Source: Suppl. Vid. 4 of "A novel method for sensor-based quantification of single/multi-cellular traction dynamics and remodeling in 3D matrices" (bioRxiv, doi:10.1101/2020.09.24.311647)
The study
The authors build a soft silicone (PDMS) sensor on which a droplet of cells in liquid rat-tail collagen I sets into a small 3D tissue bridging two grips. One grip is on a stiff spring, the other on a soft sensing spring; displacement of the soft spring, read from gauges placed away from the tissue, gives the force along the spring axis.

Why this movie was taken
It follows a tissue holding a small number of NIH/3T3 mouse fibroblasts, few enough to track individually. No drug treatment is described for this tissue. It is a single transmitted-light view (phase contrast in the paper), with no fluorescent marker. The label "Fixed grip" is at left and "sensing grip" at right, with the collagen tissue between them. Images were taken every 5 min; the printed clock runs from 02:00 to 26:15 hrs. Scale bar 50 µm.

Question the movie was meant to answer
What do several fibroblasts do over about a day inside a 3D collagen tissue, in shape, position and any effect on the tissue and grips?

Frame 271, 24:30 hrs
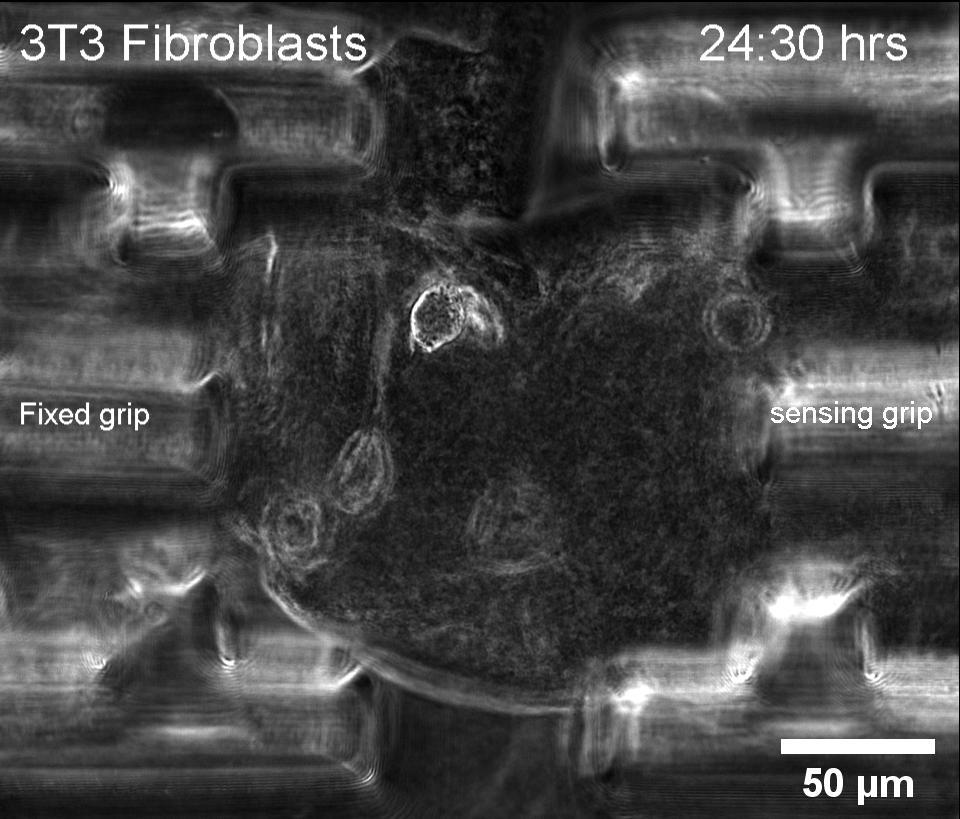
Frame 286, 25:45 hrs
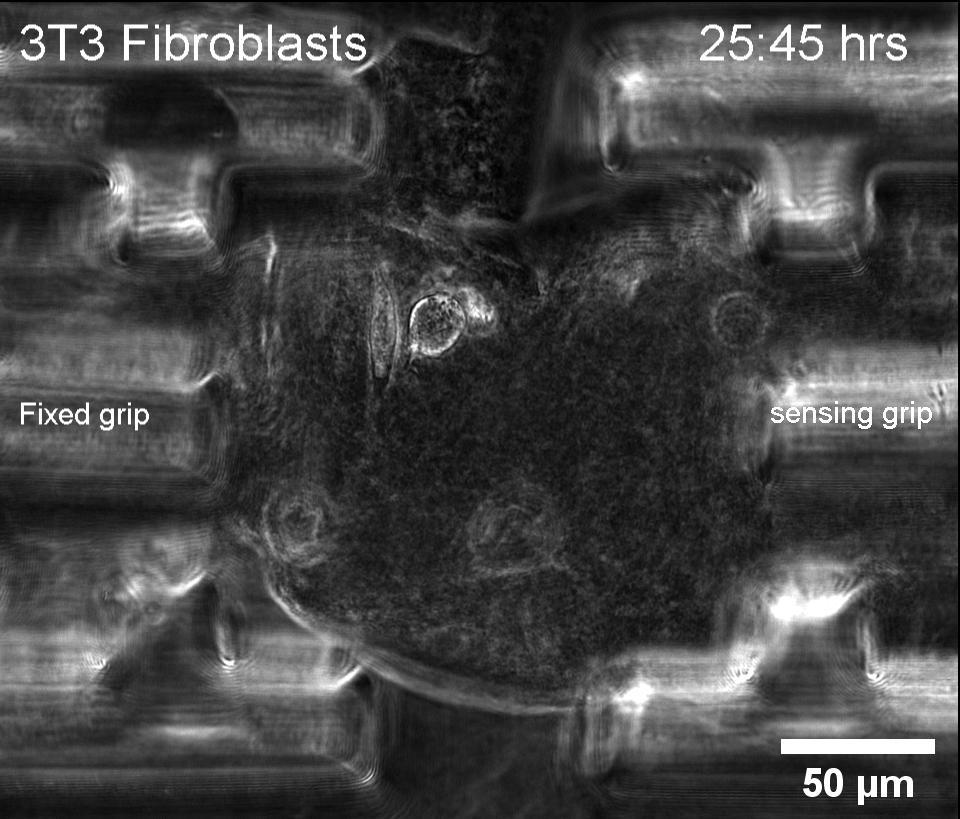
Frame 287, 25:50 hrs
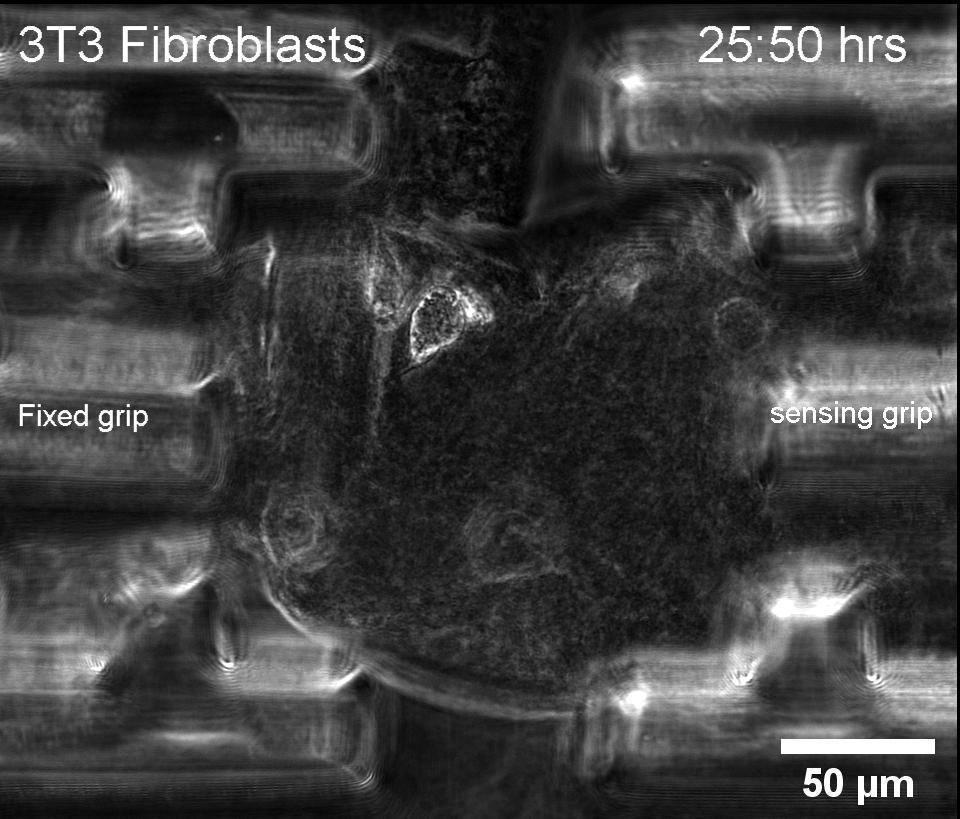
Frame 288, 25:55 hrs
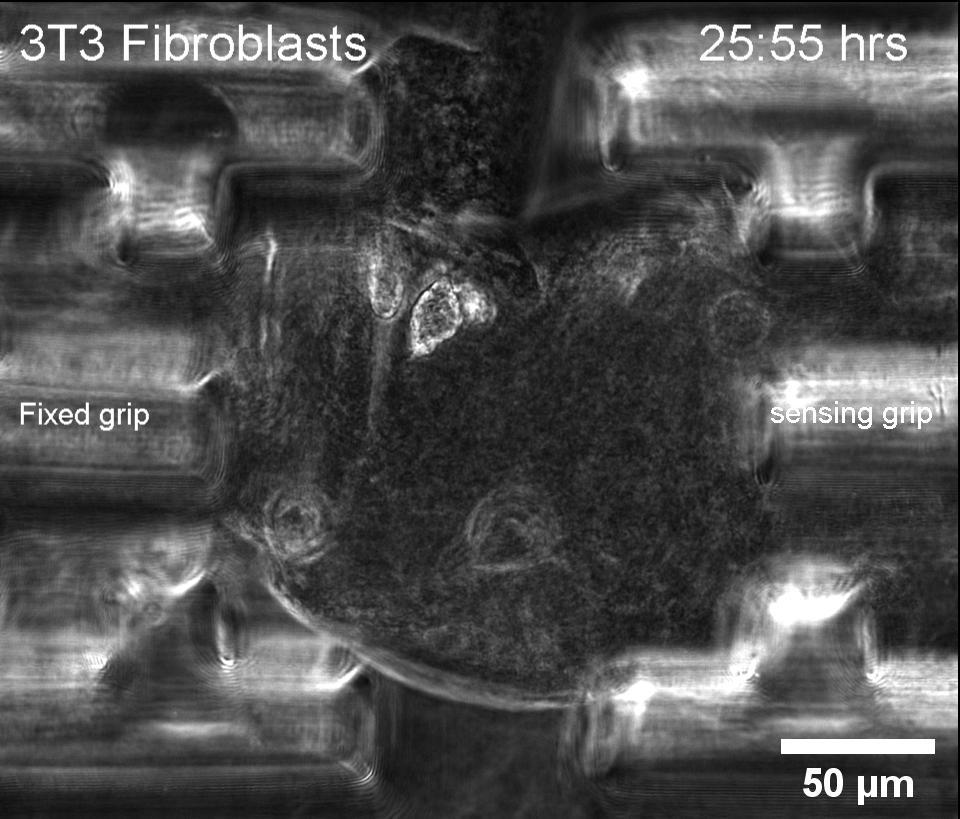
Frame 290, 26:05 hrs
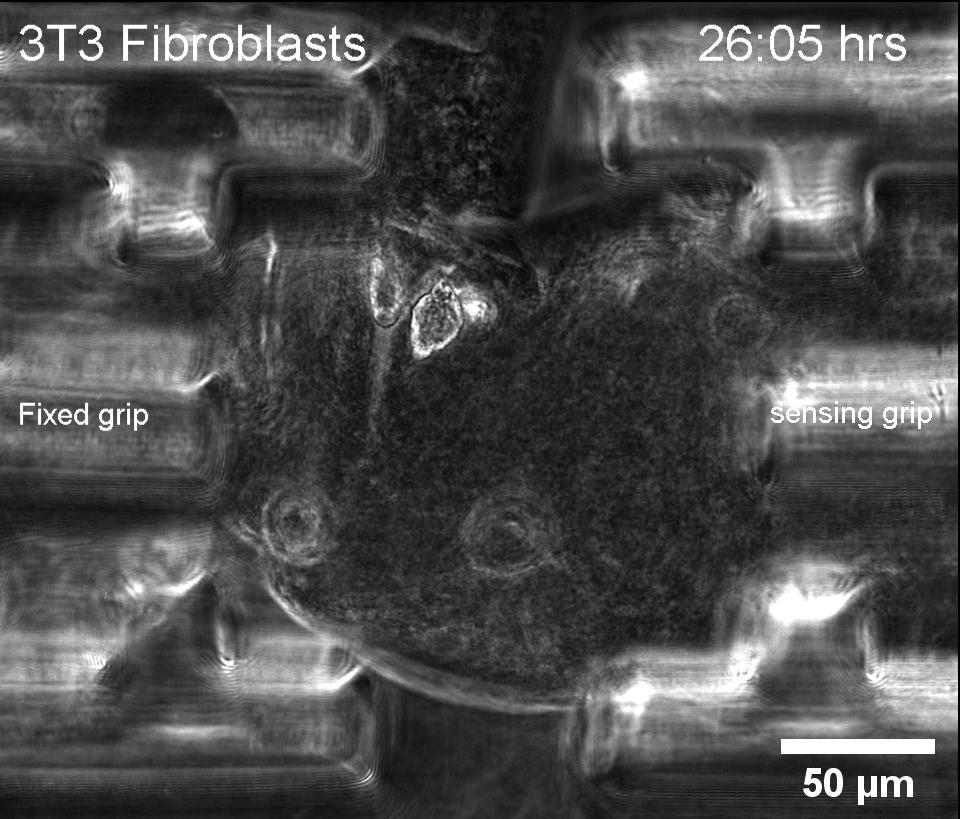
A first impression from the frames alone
Fibroblast shuttles both ways along a line present before spreading, with abrupt jumps. Seen: the cell lies as a spindle on the line, covers nearly 40 µm by 24:20, keeps a narrow neck on the line for about an hour, then jumps nearly 30 µm back between 25:20 and 25:30 and lies on the same axis. The line is present from 02:00. Established: aligned fibres can guide fibroblasts, and release of a stretched adhesion can cause rapid recoil. Inference: the neck may act as an elastic tether that lets the rear become the front, so reversal would need only failure of the far attachment.

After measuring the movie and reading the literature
Fibroblast turns back along a ready-made line
In one movie, one mouse fibroblast that appears to have arrived from outside the collagen tissue crawled about 60 µm down a line that was already there, rounded up, waited near another cell for about an hour with an extension pointing back up the line, and returned about 55 µm; elastic recoil is neither shown nor excluded.

What cannot be settled comes first. Sampling every 5 min, with no label, depth stack or drug, leaves the cause of the reversal untested. Everything below rests on one cell making one return.

The movement itself is real. A pale line on the fixed-grip side of the central cell is visible from the first frame, more curved then. The fibroblast using it appears to be a late arrival: a round cell appears outside the tissue near 19:15, reaches the margin near 22:00 and the line around 23:15, with identity inferred across gaps. It may therefore be on a surface or crease rather than inside the gel.

From 23:35 to 24:30 it moved about 60 µm down the line, in steps of up to 14 µm per 5 min. It stayed near the lower fixed-grip cell until about 25:15 and returned about 55 µm by 25:55. The largest return step was 16 µm; between 25:20 and 25:30 it moved 22 µm, not nearly 30. Frame 282 catches it midway, rear fibres attached. The last step coincides with a stage knock.

I read the "neck" as mainly the line itself plus an extension that regrew. At 24:20 the cell was round and the line just above it was close to its earlier look; later the covered zone reached higher, and the body followed. Against this, the near-bare state is clear in one frame, most regrowth took only 10 min, the automatic tip reading is erratic, and the line higher up was slightly altered, so a thin retained tail remains possible.

Recoil is not shown. The line's top end moved no more than its own scatter, and tissue beside the line shifted at most 0.2 µm per frame. Patches farther away did shift 0.2-0.3 µm at the largest step, and about 0.5 µm after the knock, so a small matrix response cannot be ruled out.

No comparable trip was seen in four other movies, which offer no comparable track. The paper marks this cell in the 24 hrs panel of Fig. 5A and says only that cells elongate and migrate. A brief force peak near 25.7 h cannot be assigned to it.

Cells on short lanes run, round up, pause and return, and NIH3T3 cells in soft fibres and collagen can be thrown in either direction by recoil. This is one more example of a known kind.

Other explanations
(1) Retained elastic tail pulls the cell back (first reader): about 15%. For: extension still on the line at 282 as the body moves; altered line signal at y 340-355 at 268-269. Against: round cell and near-baseline line at y 385-400 at 269, later advance of the covered zone, return spread over 8 frames.
(2) Slingshot-type matrix recoil contributing at 282-283: about 15%. For: pause then 16 µm step, rear fibres at 282, coincident 0.2-0.3 µm tissue shift, known in NIH3T3 and rat-tail collagen. Against: shifts are tiny, and the line top shows no movement beyond its own scatter (about 1 µm). Recoil in seconds within unresolved fibres cannot be excluded.
(3) Contact with the lower fixed-grip cell as trigger of the turn: not exclusive, perhaps 30%. The two are close at 271-280; they may lie at different depths.
(4) Drift, splice or focus artefact: under 3%, affecting only 287-288.
(5) Exchange of two cells on the line: under 3%, the cell is followed in each frame 257-292.

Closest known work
NEAREST, PMC7153896 (opened, passages): MDA-MB-231 cells on short printed lanes run pole to pole, round up, pause, repolarise and return. Same sequence; cell type, 2D lane and fixed ends differ.
PMC6414652 (opened, passages): NIH3T3 slingshot migration in soft fibre matrices and rat-tail collagen; stretch, rear failure, matrix recoil, translocation in either direction for cells with bidirectional extensions; recoil 45 µm/s. Same cells and gel type; there recoil was measured, here only 0.2-0.5 µm shifts of unclear cause.
PMC4361054 (opened, passages): fibroblasts on electrospun fibres, about 50-70 µm/h; no cell turning back in passages read.
PMC9982589, PMC6863396 (abstracts only): single-fibre migration; rear retraction.
Left as new: only one NIH3T3 example on an unidentified line at a small collagen tissue.

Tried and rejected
Retained-neck tether: less likely, not excluded. Line displacement: none beyond measurement scatter. Drift or duplicated frames as cause: rejected except the 287 knock. Automatic tip detection: unstable at 272, 275, 276, 278-280, so used with zooms. A left-cell kymograph run returned nothing and was not repeated, so reversals in other cells of this movie were not measured. Single-3T3 track noisy (median step 2.8 px, up to 24 px), qualitative only. Force link by timing only.

